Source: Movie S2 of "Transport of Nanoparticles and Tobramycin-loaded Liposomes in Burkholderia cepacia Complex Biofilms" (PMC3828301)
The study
The authors add fluorescent nanospheres to biofilms of several Burkholderia cepacia complex strains and track single particles, as a model for how antibiotic-carrying liposomes would travel. They also test liposomal tobramycin on the biofilms.

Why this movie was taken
It is an example recording of positively charged particles in a 24 h Burkholderia dolosa LMG 18943 biofilm, grown in a glass-bottom dish. The particles are yellow-green polystyrene nanospheres, about 0.23 µm across, made cationic with DMEDA and added just before filming at room temperature. Single greyscale panel from a wide-field laser fluorescence microscope (100x oil objective); the bright spots should be nanospheres. Bacteria were stained with Syto 59 in a separate colour, apparently not shown here. The biofilm was probably grown without the DNA-degrading enzyme dornase alfa, but the caption does not say. The methods give 39.2 ms between images and 5 s recordings; this file has only 87 frames, so its exact timing is uncertain. No clock or scale bar.

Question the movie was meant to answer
How do positively charged nanospheres move in this biofilm, and how are they distributed?

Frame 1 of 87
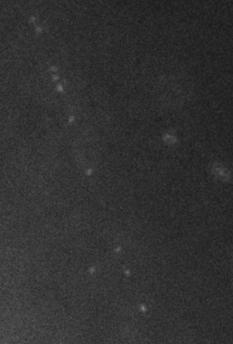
The system is a day-old *Burkholderia dolosa* biofilm: bacteria embedded in a hydrated matrix they secrete themselves, typically polysaccharide, protein and extracellular DNA. Water and small solutes pass through such matrices readily, but larger particles can be slowed by the mesh or captured by its charged polymers, and extracellular DNA, with its phosphate backbone, is strongly negative. The cationic nanospheres test that capture. They stand in for drug-carrying liposomes: a free sphere of this size in water should jitter visibly between images, whereas one bound to the matrix should stay put or move only as its anchor moves.

The matrix and the bacteria are not visible here, so the spheres alone report on them. About a dozen are spread sparsely, and they do not look randomly placed: roughly seven form a slanting file, some closely spaced and others separated by gaps, and further spheres roughly continue its direction lower down. This suggests they decorate an unseen filament, probably a negatively charged strand such as extracellular DNA, although a cell-cluster edge or chance could also line them up. Two broader, blurred signals off the file are probably spheres or small aggregates at another depth. One frame cannot show whether any sphere is bound; the following frames must test that.

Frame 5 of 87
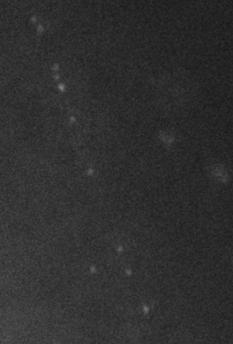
The matrix appears to be holding most of these cationic spheres. Through all five images the slanting file keeps its order and gaps, and the spheres below it stay nearly in place, moving only a fraction of a spot's width. If images are about 39 ms apart, a free sphere this size in water should wander roughly a micrometre over this interval, several times the shifts seen. This supports electrostatic binding to negatively charged matrix, though tight caging in the mesh would look similar, and neither shows that the anchor is DNA.

The sharp spheres also edge the same way together, with the lowest moving slightly farther. Such shared motion suggests that they ride on connected, compliant material, but stage drift could produce most of it. The two out-of-focus spheres or aggregates do not follow: the one nearer the file dims, spreads and shifts slightly the opposite way, so it may be more loosely held and moving in depth.

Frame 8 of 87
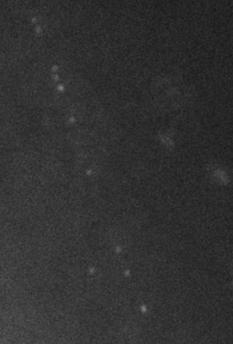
The matrix still holds these cationic spheres. Across three more images the file keeps its order, no sharp sphere leaves or swaps neighbours, and most end shifted back by a fraction of a spot's width, undoing much of their earlier shared step, where free spheres should have scattered widely. That strengthens the case for binding or tight caging over slow free diffusion.

The movement is not perfectly rigid. The lowest sphere reverses its earlier sideways excursion, and does so mostly in the first two images, ahead of its neighbours; it also ends slightly closer to them. The uppermost pair keeps its spacing, but its second sphere swings sideways in the last image while the first follows less. Stage drift may explain the shared part but not these differences, so the anchors probably have some thermal give, as a soft polymer would.

The two blurred spheres or aggregates also stay in place. Their changing outlines could reflect small movements in depth or noise, so my suggestion that one is more loosely held remains weak.

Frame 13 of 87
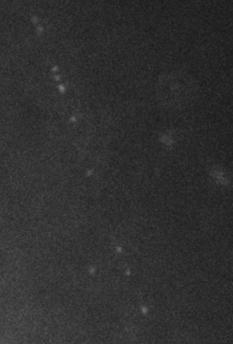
The matrix keeps its hold on the cationic spheres, and the motion now looks more like wobble about fixed points than slow travel. Every sharp sphere keeps its place and neighbours, with shifts that partly reverse from image to image. If the nominal timing holds, free spheres should by now have wandered about two micrometres since the first image, with displacement still growing. These stay within a fraction of a spot's width, which favours tethering or tight caging.

The lowest sphere ends slightly farther from its upper neighbours, so the approach I noted earlier was not a lasting trend; its anchor probably flexes. The last sphere of the file varies in brightness and is dim now, perhaps from small depth movements or noise, but it has not left.

A faint signal shows briefly at the field's edge, a little below the level of the lower cluster, and is lost again by the last two images. It is probably another sphere moving across the border or in depth, so not every sphere is held as firmly. A third, very faint, broad signal above the two blurred ones, also discernible earlier, is probably another sphere or aggregate farther from focus. The spheres may therefore occupy several depths.

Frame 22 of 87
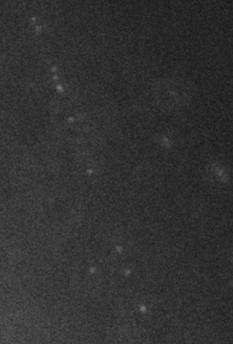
The matrix still holds the cationic spheres, but it now appears to give differently in different places. All the sharp spheres first swing sideways together, then return past their starting points, as stage or whole-biofilm movement would allow. By the end, though, the first six spheres of the file are clearly displaced sideways and keep their order, while the seventh lies slightly the other way and the three spheres clustered below are nearly where they began. The lowest sphere shifts about as far as the upper file. Stage drift would carry every sphere equally, so it cannot explain this difference, though the shift is less than a spot's width and may reverse. Probably the six share a flexible strand or a patch of soft matrix that bends, while the seventh and the cluster sit on stiffer or separate anchors. That modestly strengthens the filament idea for the upper file; what the anchor is made of remains unknown.

The faint sphere at the field's edge shows weakly again in several of the later images. The faintest broad signal now looks ring-like around a small centre, as expected for a sphere well out of focus, so it probably lies at a different depth.

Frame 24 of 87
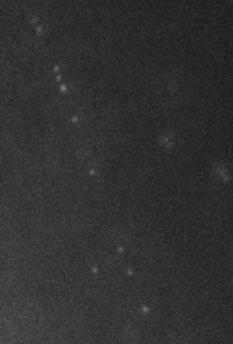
The matrix still holds the cationic spheres, but it flexes unevenly, and not in the two neat groups I proposed last time. All the sharp spheres, including the lower ones, end displaced the same way, so stage drift or bulk movement of the biofilm probably supplies a shared part. On top of that, the displacement grows along the file, from little at the uppermost sphere to most of a spot's width at the sixth, so the first six did not move as one unit here. An elastic strand bending most in its middle would look like this, though separate soft anchors could too.

The seventh sphere behaves differently: it first steps back while the middle of the file advances, then moves forward with it. Drift cannot produce opposed motion, and the two differ by about half a spot's width, well beyond localization error, so its anchor probably fluctuates on its own. No sharp sphere leaves its neighbours. The faint ring-like signal and the sphere at the field's edge both fade, perhaps by going further out of focus or out of view; this is not evidence of escape.

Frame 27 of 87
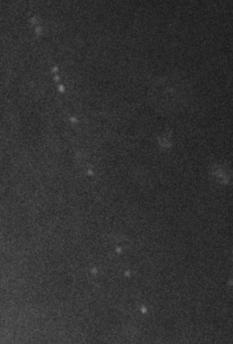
The biofilm and its captured cationic spheres mostly shift together over this interval. By the end, nearly every sharp sphere has edged the same way by a fraction of a spot's width, and the two blurred ones, at another depth, have probably followed. Motion this widely shared is best explained by stage drift or bulk movement of the biofilm. It is not simultaneous, however: the middle of the file and the seventh sphere move first and the uppermost pair catches up in the last image. That lag suggests the file bends briefly and then relaxes, so the bending I inferred was real but transient.

Of the lower cluster of three, the right flanking sphere moves farther than the rest and the left one less, narrowing their gap by about a third of a spot's width, so their anchors probably give locally. None escapes.

The faint sphere at the field's edge, slightly below this cluster, returns brighter than before and persists. It may have been brought into view by the shared shift, though movement in depth or free diffusion remains possible.

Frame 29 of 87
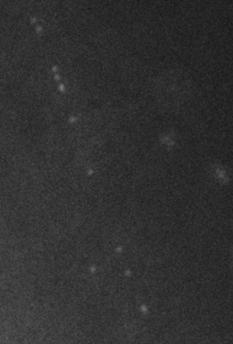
The matrix still holds the sharp cationic spheres, and at least one anchor appears to give and recoil. In the lower cluster of three, the right flanking sphere swings outward in the first image and mostly returns in the second. The left one edges the other way and stays displaced, so their gap, which had just narrowed, widens by more than half a spot's width and then partly closes. Drift cannot move neighbours apart, and the change is well beyond localization error, so soft, independent tethers are the likelier cause. Most other sharp spheres share a smaller shift along the file, consistent with drift, and the file keeps its order.

The faint signal at the field's edge persists for one image and is then lost. Without a matching sideways shift of the other spheres, my suggestion that drift brought it into view is weaker; it may be a sphere moving in depth or diffusing more freely, though so faint a signal could be lost in noise.

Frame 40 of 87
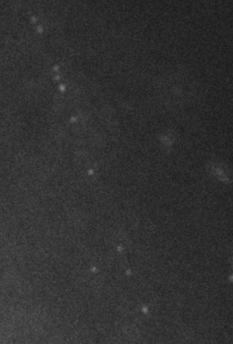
The matrix goes on holding the sharp cationic spheres. About midway they step together by a fraction of a spot's width, then mostly return in the next image, which a small stage or whole-biofilm movement explains better than local bending. By the end the file and lower cluster keep essentially their starting order and spacing, so over this longer interval their displacement still has not grown as free diffusion would require.

The sphere at the field's edge reappears at about the same level, fades, and is brightest in the last image. Repeated returns to one place make my suggestion of freer diffusion less likely; it is probably a held sphere wobbling across the border or in depth. Shared drift does not explain it well, because the other spheres end slightly displaced toward that edge, which would carry it out of view.

The faint ring-like signal also returns before fading again, so its earlier fading was not escape. The blurred spheres or aggregates stay put despite changing outlines.

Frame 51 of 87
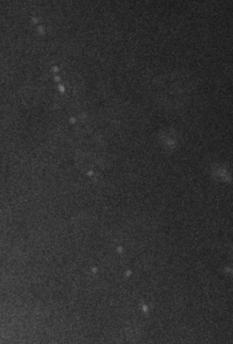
The matrix does not hold every cationic sphere equally firmly. The sphere at the field's edge moves inward and up to about the level of the lower cluster, by about one and a half spot widths in total, mostly in the second half of the interval, and ends dimmer and more diffuse. Most other sharp spheres shift a fraction of that distance, slightly downward, so drift cannot carry it. My reading of it as a held sphere merely wobbling at the border now looks too strict: it probably has a long, slack tether or a roomy pore, or is diffusing slowly through the mesh. If the nominal timing holds, its travel is still short of what a free sphere should cover.

The file and lower cluster keep their order and almost the same spacing, which still favours binding or tight caging. The uppermost pair edges one way across the file while the middle edges slightly the other, as a bending strand would. The lowest sphere ends more than a third of a spot's width nearer the cluster, against the shared shift, so its anchor probably gives.

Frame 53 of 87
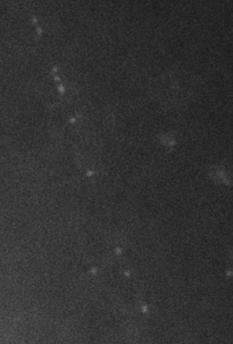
The loosely held sphere at the field's edge reverses much of its earlier excursion. It moves outward and down by most of a spot's width in the first image, back to slightly below the lower cluster's flanking spheres. It then edges inward again and looks compact, probably because it returned toward focus. The lower cluster moves the same way in the first image but only about a fifth as far, so shared motion cannot explain the step. Returning to a place it has occupied before fits a slack tether or roomy pore better than slow passage through the mesh, but two images cannot exclude diffusion, which also reverses by chance.

The matrix holds the other sharp spheres more tightly. The second sphere of the file shifts sideways by a fraction of a spot's width while the first barely shifts, so its anchor probably gives locally, although its faintness makes this uncertain. The middle of the file ends nearly where it began, and no sphere leaves its neighbours.

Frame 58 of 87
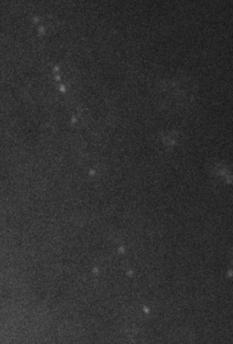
The loosely held sphere at the field's edge makes another excursion and comes back. It slips outward and down in the first image until it is barely visible, re-enters over the next two while rising slightly, then settles near its starting level. The other sharp spheres shift only slightly in that first step, so drift cannot account for it. Another return to the same place strengthens the slack tether or roomy pore reading over passage through the mesh, although the field border hides part of the path.

The matrix still holds the other cationic spheres tightly. By the end nearly all have edged the same sideways way by a fraction of a spot's width, as stage or whole-biofilm movement would produce. Two of the lower cluster go about twice as far as the middle of the file, and the lowest sphere drops while the cluster rises, widening their gap by more than a third of a spot's width. Both differences are well beyond localization error, so the matrix probably gives locally. The cluster dims while the lowest sphere stays bright, perhaps because the spheres sit at slightly different depths; none escapes.

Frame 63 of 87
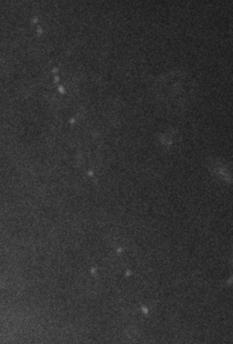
The loosely held sphere at the field's edge travels again while the matrix keeps its grip on the others. It stays near the level of the lower cluster for one image, then works downward in uneven steps, ending nearly one and a half spot widths lower, dimmer and more diffuse, so it has probably also moved in depth. The other sharp spheres shift only a small fraction of that distance downward, and midway they briefly move up, so drift cannot carry it. Because it has not returned by the end, my preference for a slack tether or roomy pore is weaker than I stated: slow, hindered diffusion through the mesh fits too.

The file and lower cluster keep their order and mostly share a small sideways shift, as drift would produce. The second sphere moves farther than the first, perhaps because its anchor flexes; the third edges slightly closer to the fourth, but this is near localization error. No firmly held sphere escapes.

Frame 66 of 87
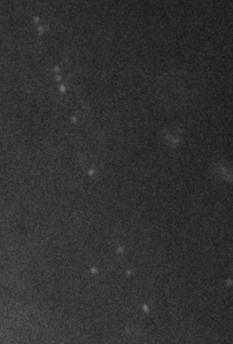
The matrix still holds the sharp cationic spheres, and its response is again slightly uneven. All of them edge up and sideways by a fraction of a spot's width, which drift can explain, but the first six of the file move somewhat farther than the seventh and the lower cluster. This resembles the division I proposed earlier and then doubted, so the upper file may sit on softer matrix or share a strand that bends. The lowest sphere rises toward the cluster, closing the gap that had widened, as a flexing anchor would allow.

The blurred sphere or aggregate nearer the file shifts away from it by perhaps a spot's width, mostly in the last image, while the other blurred one stays put. It may be more loosely held, but its uneven, changing outline could mimic movement.

The sphere at the field's edge brightens at once, then dims again while edging slightly inward and lower, without returning to its earlier level. It has probably moved briefly toward focus; a slack tether, roomy pore or hindered diffusion all still fit.

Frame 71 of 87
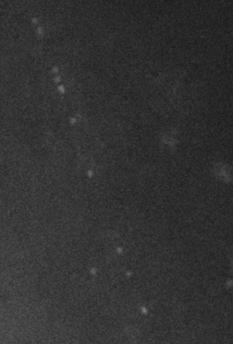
The matrix keeps its hold on the sharp cationic spheres. Both the file and the lower cluster settle downward and slightly sideways, undoing part of the last shift, as drift or whole-biofilm movement would produce, but the file goes farther sideways than the cluster, whose right flanking sphere hardly moves that way. This again suggests that the file gives as a unit, though the difference is small. The lowest sphere drops much farther than the rest, reopening its gap with the cluster by about a quarter of a spot's width, so its anchor probably flexes.

The loosely held sphere at the field's edge slips outward until barely visible, re-enters more than half a spot's width higher, then drops back near its starting level. The other spheres do not make that rise and fall, so it moves on its own. It remains below its older position, so a roomy pore, a slack tether and hindered diffusion all remain possible.

The blurred sphere or aggregate nearer the file dims and shifts back toward it. Its previous move away was therefore not a lasting escape, and was perhaps only a changing outline.

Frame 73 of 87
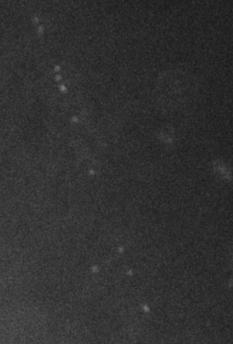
The matrix keeps its hold on the sharp cationic spheres, and the motion over these two images is mostly shared. Most of the file and lower cluster barely move at first, then step up and sideways together by a fraction of a spot's width, partly reversing their last settling, as stage or whole-biofilm drift would produce. The seventh sphere makes its sideways step one image early, and the third goes farther sideways than the fourth, so these anchors probably flex on their own.

The loosely held sphere at the field's edge stays put in the first image, then slips outward and is nearly lost. Unlike its earlier excursions, this one matches the sideways drift in size and timing, so it is weak evidence of independent movement, although the sphere does not clearly rise with the others.

The blurred sphere or aggregate nearer the file changes outline again, so its apparent movement remains unreliable. The faint ring-like signal is discernible once more, so that sphere has probably stayed out of focus nearby.

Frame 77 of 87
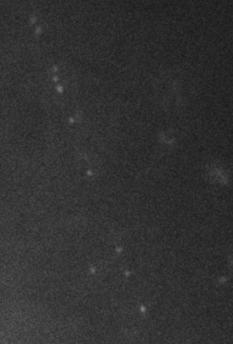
The loosely held sphere at the field's edge moves inward again, independently of the firmly held ones. It comes into view, slips partly back, then jumps further inward in the last image, ending nearly two spot widths from where it began and slightly higher, farther inside the field than at any time before. The other sharp spheres also edge that way, but only about a third as far and slightly downward, so drift supplies only part of its travel. Reaching new ground weakens a short tether or small pore and gives more weight to slow, hindered diffusion, although the border has hidden part of its path.

The matrix keeps its hold on the other sharp spheres, whose mostly shared shift suggests stage or whole-biofilm movement. The fifth and sixth spheres of the file go slightly farther than the lower cluster, but so does the lowest sphere, so this does not mark out one softer patch. The blurred sphere or aggregate nearer the file looks more like a broken ring yet stays in place, so its changing shape is probably defocus and noise, not release.

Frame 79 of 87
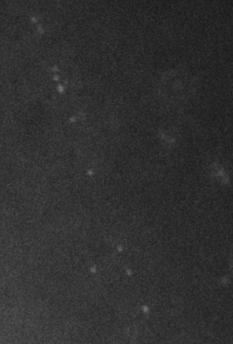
The matrix keeps its hold on the sharp cationic spheres, which mostly edge slightly sideways and upward together, as stage or whole-biofilm drift would produce. The lowest sphere goes farther sideways than almost all of them, in two similar steps and without rising, so its gap with the lower cluster widens again. Its anchor probably gives more than its neighbours' do, since this gap has opened and closed repeatedly by more than localization error allows. The second sphere of the file also swings sideways in the last image while the first does not follow, but it is too faint to show local flexing with confidence.

The loosely held sphere at the field's edge stays nearly in place, then slips outward by about half a spot's width and dims, remaining well inside its former range. Drift supplies part of that step, so it adds little to the choice between tether, pore and hindered diffusion.

The blurred sphere or aggregate nearer the file fills in and then looks broken again without leaving, which fits defocus and noise.

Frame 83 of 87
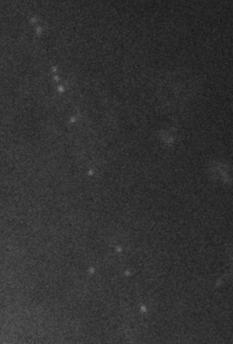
The biofilm yields unevenly here, this time more around the lower spheres than along most of the file. The lower cluster of three and the lowest sphere end shifted sideways by about a fifth to two fifths of a spot's width, while the third to seventh spheres of the file stay nearly put. Uniform stage drift cannot produce that difference, which exceeds localization error several times, so the matrix probably deforms locally. My suggestion that only the upper file sits on softer matrix therefore looks weaker. The lowest sphere and the right flanking sphere of the cluster lift together in one image and drop back together, so they may share a flexible anchor.

The loosely held sphere at the field's edge stays near its starting place while dimming, then moves inward over the last two images, ending about a spot's width away and slightly lower. The lower cluster shifts the same way but only about a quarter as far, so most of its travel is its own. A faint curved band now trails from it outward and up along the border. It may be out-of-focus spheres, an aggregate or a strand carrying them, and it is too extended to be this sphere alone. No firmly held sphere escapes.

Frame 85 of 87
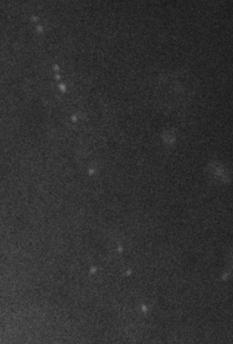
The loosely held sphere at the field's edge travels back outward and upward by more than one and a half spot widths. In the first image only the curved band along the border can be made out; in the second the sphere looks compact again at the band's inner end, so it probably also moved in depth. The other sharp spheres share only a small part of that movement, so drift cannot carry it. It now lies well inside the border and a little below the lower cluster's flanking spheres, higher than where it first appeared, so this is not a return to its starting place. A roomy pore or hindered diffusion fits, and because the sphere was lost for one image beside the band, its identity across that image is not certain.

The matrix keeps its hold on the other sharp spheres. The lower cluster and lowest sphere edge back sideways first, while much of the file moves slightly the other way; then the file follows and rises farther. This fits local flexing on top of shared drift, with neighbouring spheres moving together, so the unevenness in my last note was transient. The blurred spheres or aggregates change outline without leaving.

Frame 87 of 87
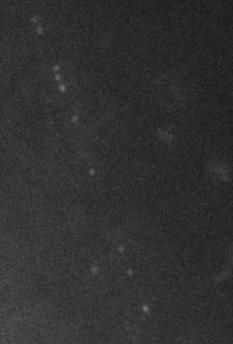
The loosely held sphere at the field's edge moves inward and slightly down again by about a spot's width, almost all in the first image, then merges with the curved band beside it into one diffuse streak. In the first image sphere and band are separate, so the streak is not simply this sphere blurred by motion; the band is probably other out-of-focus particles or a strand carrying them, which the sphere may touch. The other sharp spheres edge slightly outward instead, so drift cannot carry it. The sphere has ended farther inside the field than it was for most of the movie, which favours hindered diffusion or a large pore over a short tether.

The matrix holds the remaining sharp spheres to the end, and they keep their order and neighbours, so binding or tight caging is well supported. Their small wobble is not random: apart from the shared motion, the file's spheres move mainly across its line, close neighbours go together, and the uppermost pair tends to go against the middle. A flexible strand would behave like this, so a filamentous anchor is better supported than by alignment alone. Whether it is extracellular DNA cannot be told without labelling it.

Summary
A *Burkholderia dolosa* biofilm is a hydrated matrix whose polymers, often including negatively charged extracellular DNA, can capture positively charged particles. At the nominal image interval the movie lasts about 3.4 s, long enough for a free sphere this size to wander several micrometres in water. Instead, eleven sharp cationic spheres keep their order and neighbours throughout. They jitter together by about a tenth to a sixth of a spot's width, probably from stage or whole-biofilm movement, and the mean position of each changes by only about an eighth of a spot's width or less from start to end. On top of this, parts of the matrix flex locally by about a tenth of a spot's width, several times less than the largest shifts but above localization error. One sphere at the field's edge first shows at about 0.3–0.4 s (frames 8–11), returns intermittently, is nearly always visible from about 1.5 s (frame 40), and wanders more than two spot widths, ending well inside the border beside a faint curved band. Two blurred spheres or aggregates and a fainter ring-like one, probably at other depths, stay near their places. The bacteria and matrix themselves are unseen.

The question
The movie answers partly. Most cationic spheres are nearly immobile: their squared displacement rises little after the first few images (compare frames 1, 24, 53, 73 and 87), so binding or tight caging is well supported. A minority moves more: the edge sphere's squared displacement keeps growing over about 1.2 s without a clear plateau (frames 40–87), which favours hindered diffusion, or a pore larger than it explored, over a short tether. Electrostatic binding is likely but untested, since neutral or negative spheres are not shown. In *Pseudomonas aeruginosa* biofilms, positive 200 nm particles moved thousands of times more slowly than calculated for water, but negative ones of similar size were also slowed hundreds of times [PMC7864955], so mesh size can contribute. The distribution is sparse and uneven, with seven spheres in a slanting file (every frame), others scattered below and some out of focus. Without stained bacteria or a scale bar, neither location relative to cells nor diffusion coefficients can be given.

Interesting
First, the seven-sphere file behaves like a flexible strand. Apart from the shared motion, its spheres wobble about twice as far across the file as along it, close neighbours mostly move together, and the uppermost pair tends to oppose the middle. The authors' other recording, in *B. cenocepacia*, also shows files whose neighbours wobble together, largely across the file. I am fairly confident of the coupling, less of the strand, since three of the lower spheres show a weaker wobble in the same direction. Extracellular DNA is a candidate: it is abundant in 24 h *B. cenocepacia* biofilms [PMC3682984]. DNA labelling would test it; dornase alfa alone may not, because DNase made those biofilms thicker.

Second, the edge sphere roams while its neighbours stay held, so the matrix probably contains looser regions. I am confident it moves independently, but the border hides part of its path and the late curved band complicates tracking. Longer, centred, three-dimensional tracking would show whether its displacement reaches a plateau.

Third, the lowest sphere's gap with the cluster above repeatedly opens and closes by up to a quarter of a spot's width, suggesting softer local anchoring. Each large change exceeds localization error, though its elongated spot could be two unresolved spheres. Drift-corrected tracking against spheres stuck to glass, ideally with microrheology, could map local stiffness.

